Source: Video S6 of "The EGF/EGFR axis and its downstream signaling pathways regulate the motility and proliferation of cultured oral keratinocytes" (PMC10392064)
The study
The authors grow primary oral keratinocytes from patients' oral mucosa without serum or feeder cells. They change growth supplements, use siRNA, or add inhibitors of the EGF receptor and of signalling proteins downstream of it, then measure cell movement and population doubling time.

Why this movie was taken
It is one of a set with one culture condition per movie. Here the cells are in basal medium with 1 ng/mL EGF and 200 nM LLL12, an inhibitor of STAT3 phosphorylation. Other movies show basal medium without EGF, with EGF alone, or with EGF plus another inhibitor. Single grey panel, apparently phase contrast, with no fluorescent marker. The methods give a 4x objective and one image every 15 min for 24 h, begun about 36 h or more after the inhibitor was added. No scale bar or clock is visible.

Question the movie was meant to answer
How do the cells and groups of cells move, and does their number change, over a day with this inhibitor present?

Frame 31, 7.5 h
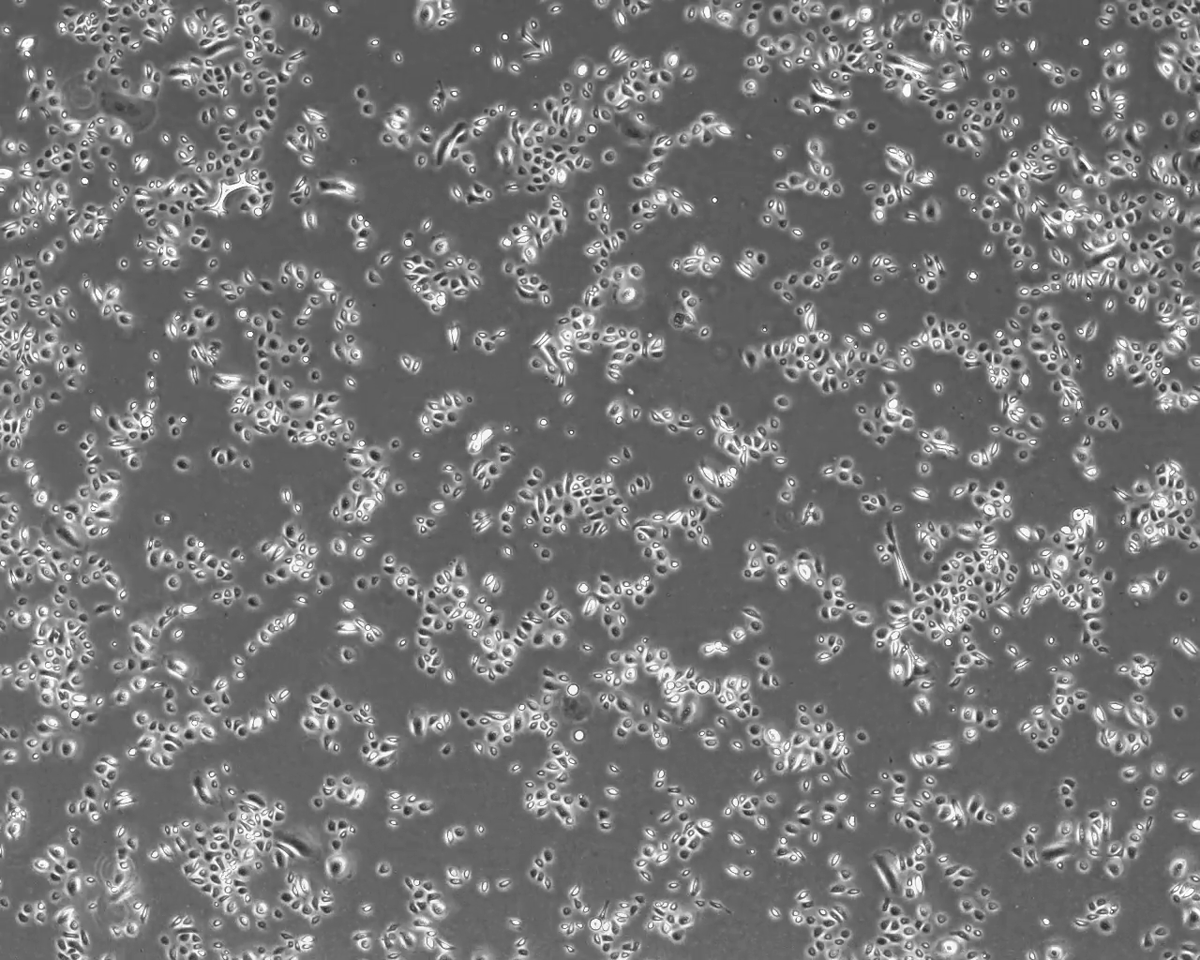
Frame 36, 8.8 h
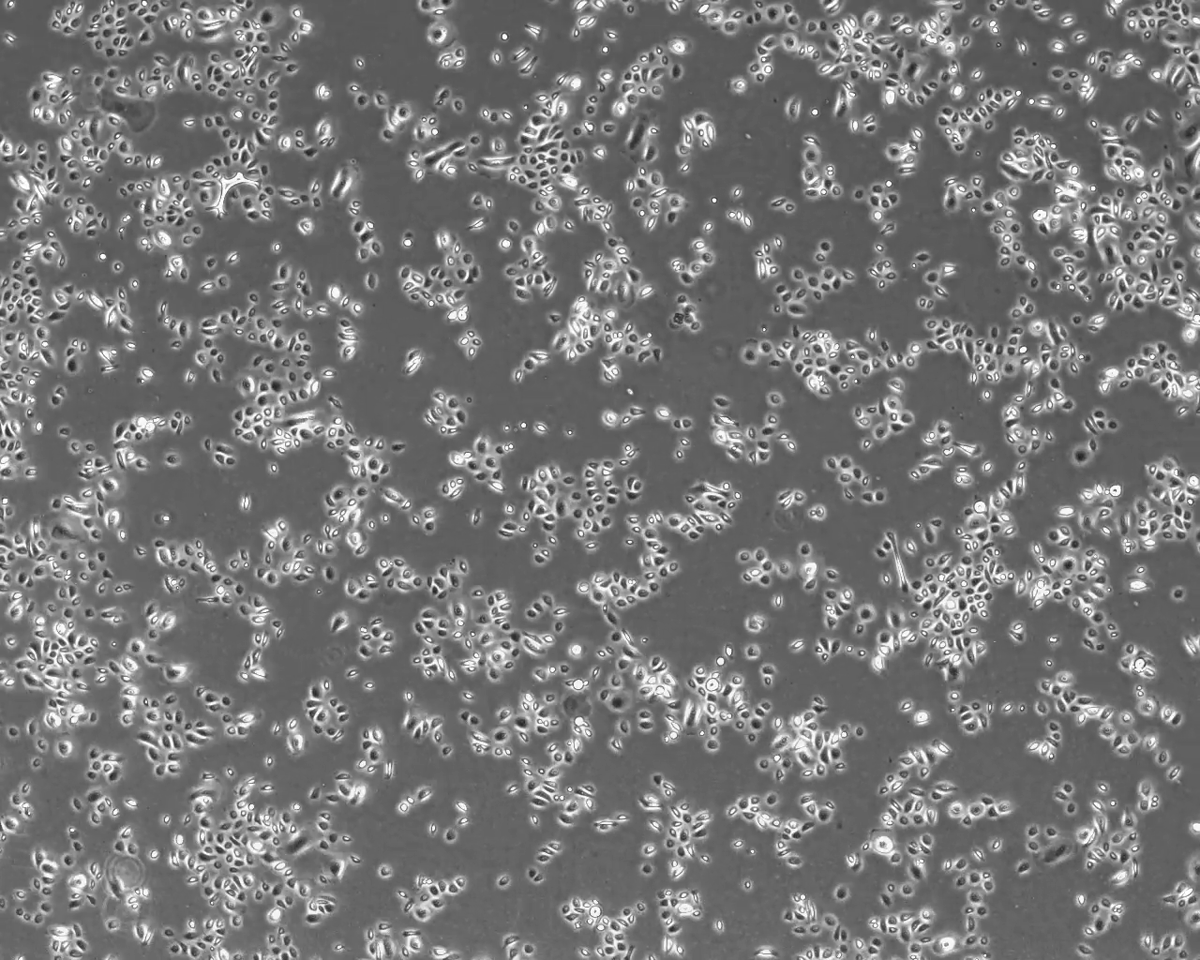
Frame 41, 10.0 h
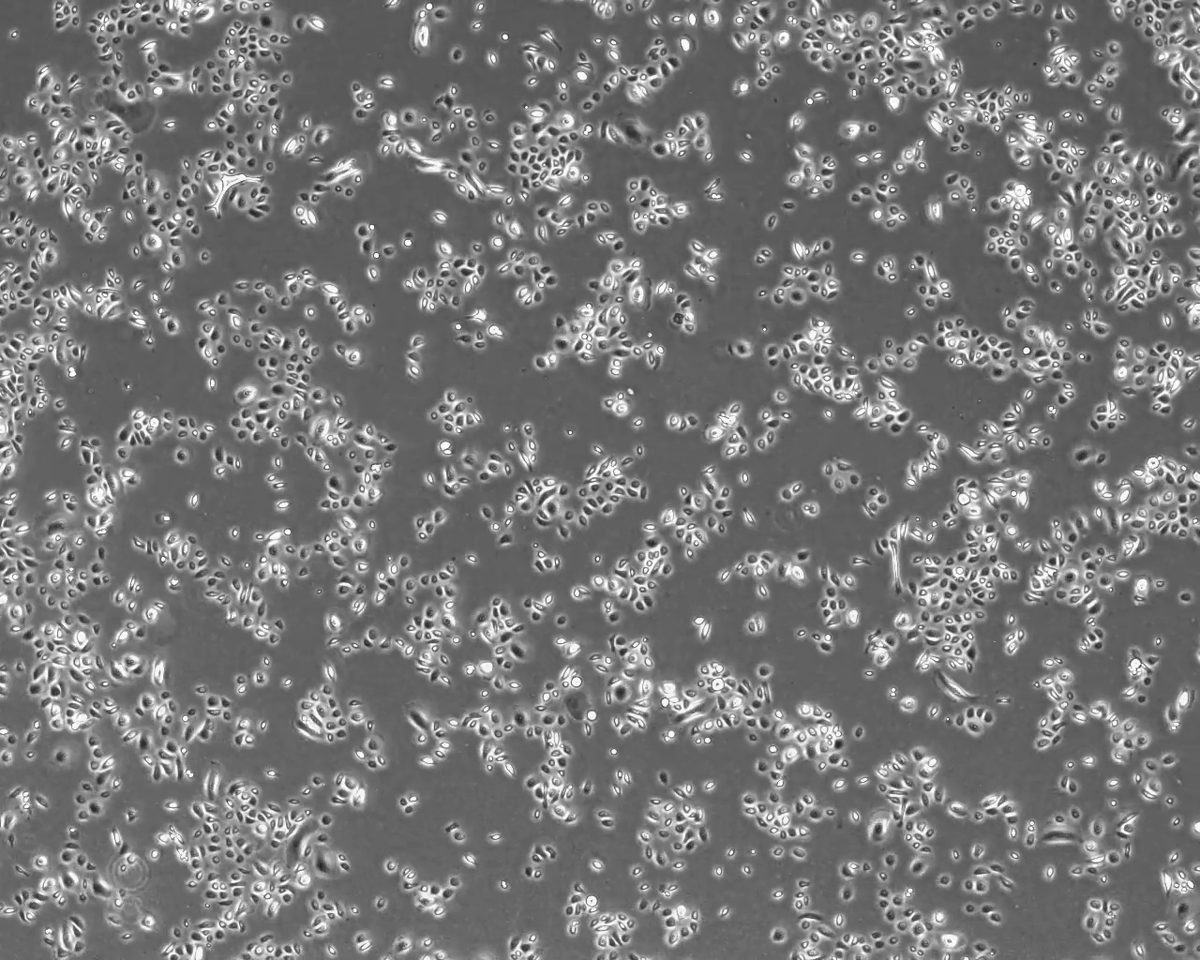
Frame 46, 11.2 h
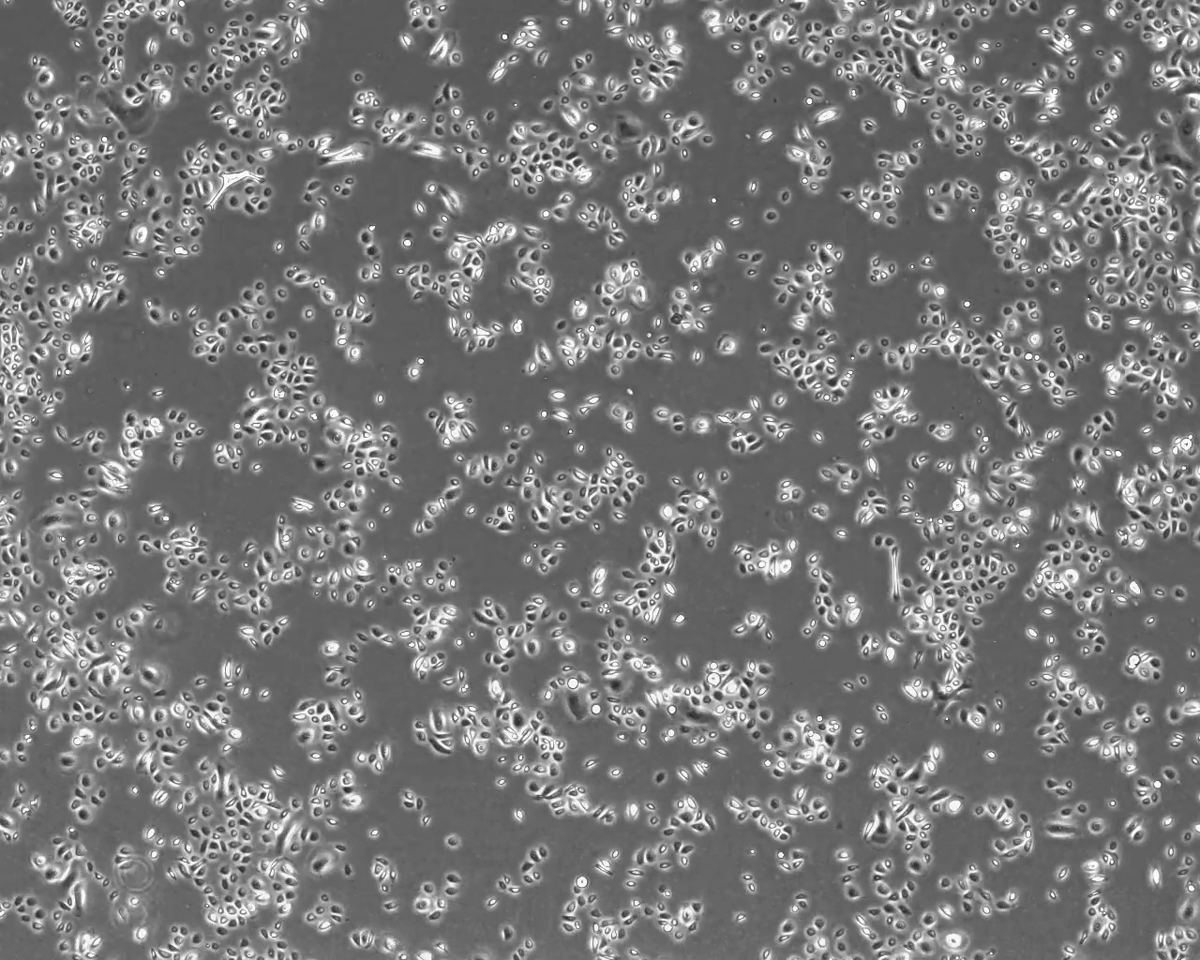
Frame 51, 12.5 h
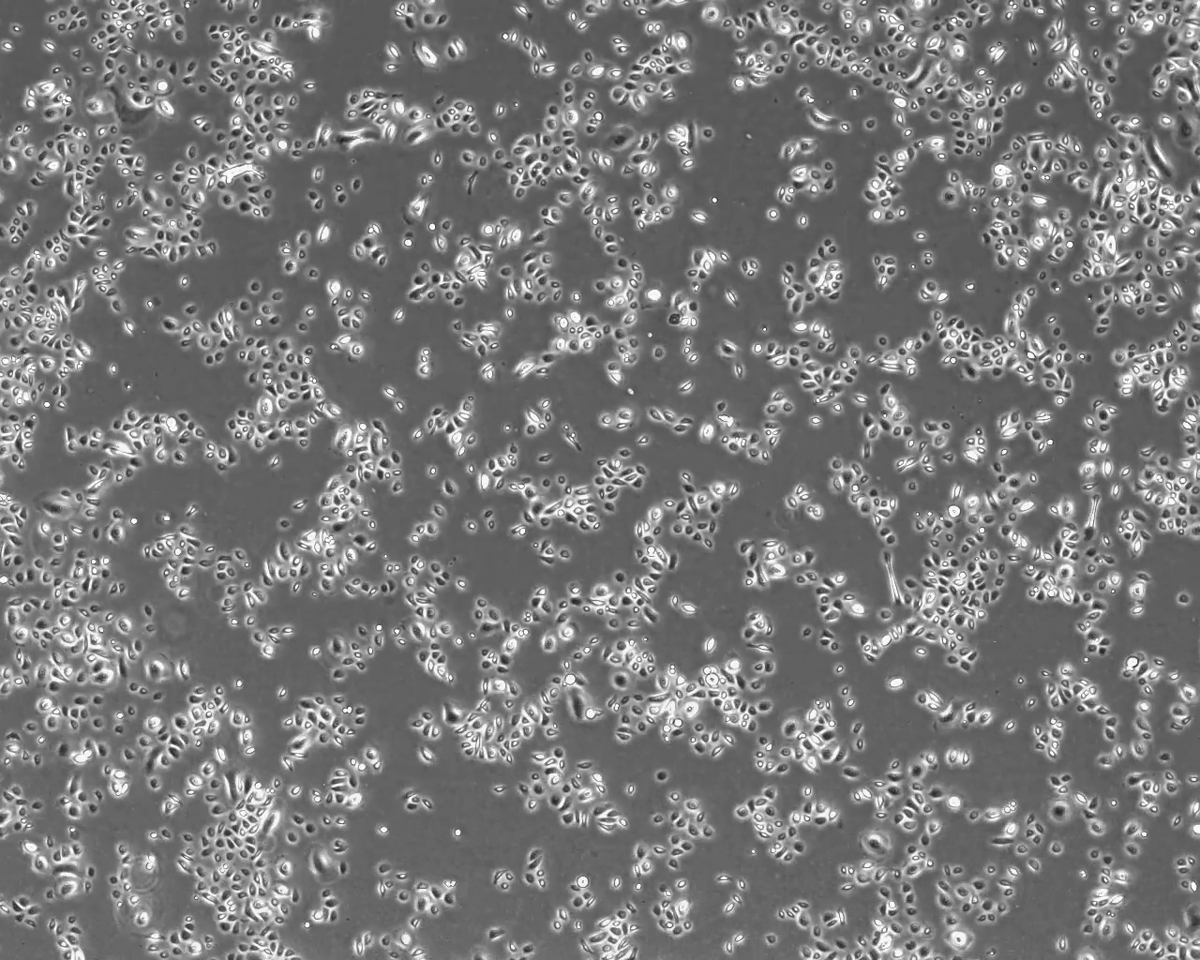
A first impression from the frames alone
Isolated keratinocytes slow about twice as much as crowded ones, late in an already drug-adapted culture. The notes' step measurements at equal crowding fall gradually to about a quarter below the first hour, and isolated cells' steps are nearly halved. The cells had already spent 36 h or more in LLL12, so this is not the onset of the block. The summary reports little slowing in the EGF-alone movie. Contact inhibition would slow crowded cells most, and the opposite is seen. Inference: neighbours may sustain motility through autocrine EGF-family ligands, shared matrix or cadherin-linked signalling, and STAT3-limited cells may depend on this support. Another possibility is that the singles left late in the movie are a selected set of differentiating or damaged cells.

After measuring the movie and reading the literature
Isolated mouth cells probably do not slow selectively
Mouth-lining cells given a STAT3 blocker slow by about a quarter over a day in this one movie, but the apparent extra slowing of lone cells is about what tracking mix-ups in crowded areas would produce.

The decisive tests of the proposed mechanism, a vehicle control, STAT3 siRNA and added growth factor, cannot be run on these movies. What can be tested is whether lone cells slow more than crowded ones.

Keratinocytes in EGF plus LLL12 do slow over the day in this field. Cells with at most two neighbours within 40 pixels fall from 5.8 to 4.3 pixels per 15 minutes, a ratio of 0.73 between the first and last quarters; cells with ten or more fall from 4.2 to 3.6, a ratio of 0.86. Drift is negligible. The raw difference is real as a number: it appears in 9 of 12 tiles and its interval excludes equality. Lone cells lose about a quarter, not nearly half.

The selectivity is nevertheless probably not biology. In a crowd, a far-moving cell is easily linked to the wrong neighbour, which is close by, so real changes look smaller. I moved cells on their real positions and relinked them under eight settings. Uniform slowing to 0.72 fitted the four observed ratios best in all eight; slowing only lone cells would have left crowded classes near 1.0. A graded slowing fitted worse, but in some settings its sparse-to-dense ratio lies inside the observed interval, so a mild difference is not excluded. Local image correlation, which needs no tracking, rises by 0.139 around lone and 0.115 around crowded cells; the difference includes zero. By that measure only 1 of 4 inhibitor movies, U0126, shows lone-cell selectivity, and LY294002 shows the opposite.

Dead singles do not explain the slowing: the stationary fraction does not rise, the fast quartile also slows, and object size is unchanged. Nor are lone cells a lasting group: of linked sparse cells, about half are no longer sparse one frame later, some through wrong links.

The slowing itself is in the paper. Fig. S1A shows motion speed falling from about 46 to 38.5 micrometres per hour with LLL12 and from about 49 to 39 with EGF alone; the authors call the LLL12 effect minimal. The other downstream inhibitors also decline. Their earlier paper reports declining motion in cultures that start crowded.

One lead remains. Sparse cells do not slow in the single EGF-alone movie (1.12) but do in all four EGF-plus-inhibitor movies opened, weakly in U0126. With one field each and no vehicle movie, the cause is untested and not specific to STAT3.

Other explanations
1. Neighbours sustain STAT3-limited cells (first reader). Tests needed and not possible here: STAT3 siRNA, vehicle, conditioned medium or added ligand. FOR: raw ratios 0.73 against 0.86, 9 of 12 tiles. AGAINST: uniform slowing predicts the gradient; tracking-free difference includes zero; LY294002 and PP2 show a similar raw gradient among movers (0.76 to 0.86; 0.83 to 0.94), so it is not specific to STAT3; only 54% (early) and 45% (late) of sparse cells are still sparse one frame later (excludes unlinked cells, includes wrong links). Probability 0.08.
2. Late singles are damaged, differentiated or debris. FOR: objects isolated for 8+ frames are slow, equally early and late (2.88, 2.47 px; n=117, 47). AGAINST: the <1 px fraction does not rise (0.14->0.09), the upper quartile falls 10.0->6.9 px, the decline persists among movers (0.74), median single-object area is unchanged (294.5->290 px). Contrast falls (65.9->56.7), so some change in appearance is possible. Identity over 24 h was not tracked. Probability 0.08 as main cause.
3. Contact inhibition or density alone. FOR: the field fills (foreground 0.46->0.69) and the authors' EGF curve also falls. AGAINST as sole cause: sparse cells slow at matched neighbour number here, not in the EGF movie. Contributory.
4. Drift or repeated frames: excluded. Focus judged by eye only.

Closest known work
Nearest: PMC10392064 (source; passages and figures opened). Same cells and movies; slowing over the day plotted for EGF and EGF+LLL12 alike. Left as new: only the split by crowding.
PMC8128884 (passages read): same optical-flow method; oral keratinocyte motion speed declines over 4 h from 70-90% confluency, is unchanged at 50%, rises slightly at 30%. Same: density-linked slowing. Differs: no inhibitor, no single cells.
PMC2360627 (abstract and opening read): STAT3 knockdown or dominant negative limits EGFR-mediated motility in prostate carcinoma cells. Differs: cell type, wound assay, no neighbour effect in the part read.
PMC5507264 (abstract read): epithelial speed distributions change non-monotonically with plating density. Differs: MDCK and B16F10, no STAT3 in the abstract.
PMC5907143 (search abstract only): single-molecule tracking makes linking errors when movement is large relative to spacing. Same kind of bias, other objects.

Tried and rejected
Whole-pixel median steps: too quantised, replaced by subpixel means. Matching to mirrored frames as a null: false links are shorter in crowds (7.1 against 11.4 px), which led to the calibration. Step by time spent isolated: groups isolated for 1 to 7 frames are all slower late, the 8+ group is slow at both times; no clear fall with time alone. Calibrated EGF dense values hit the ceiling and were not used. First all-movie detection was too slow and returned nothing (a check timing check).

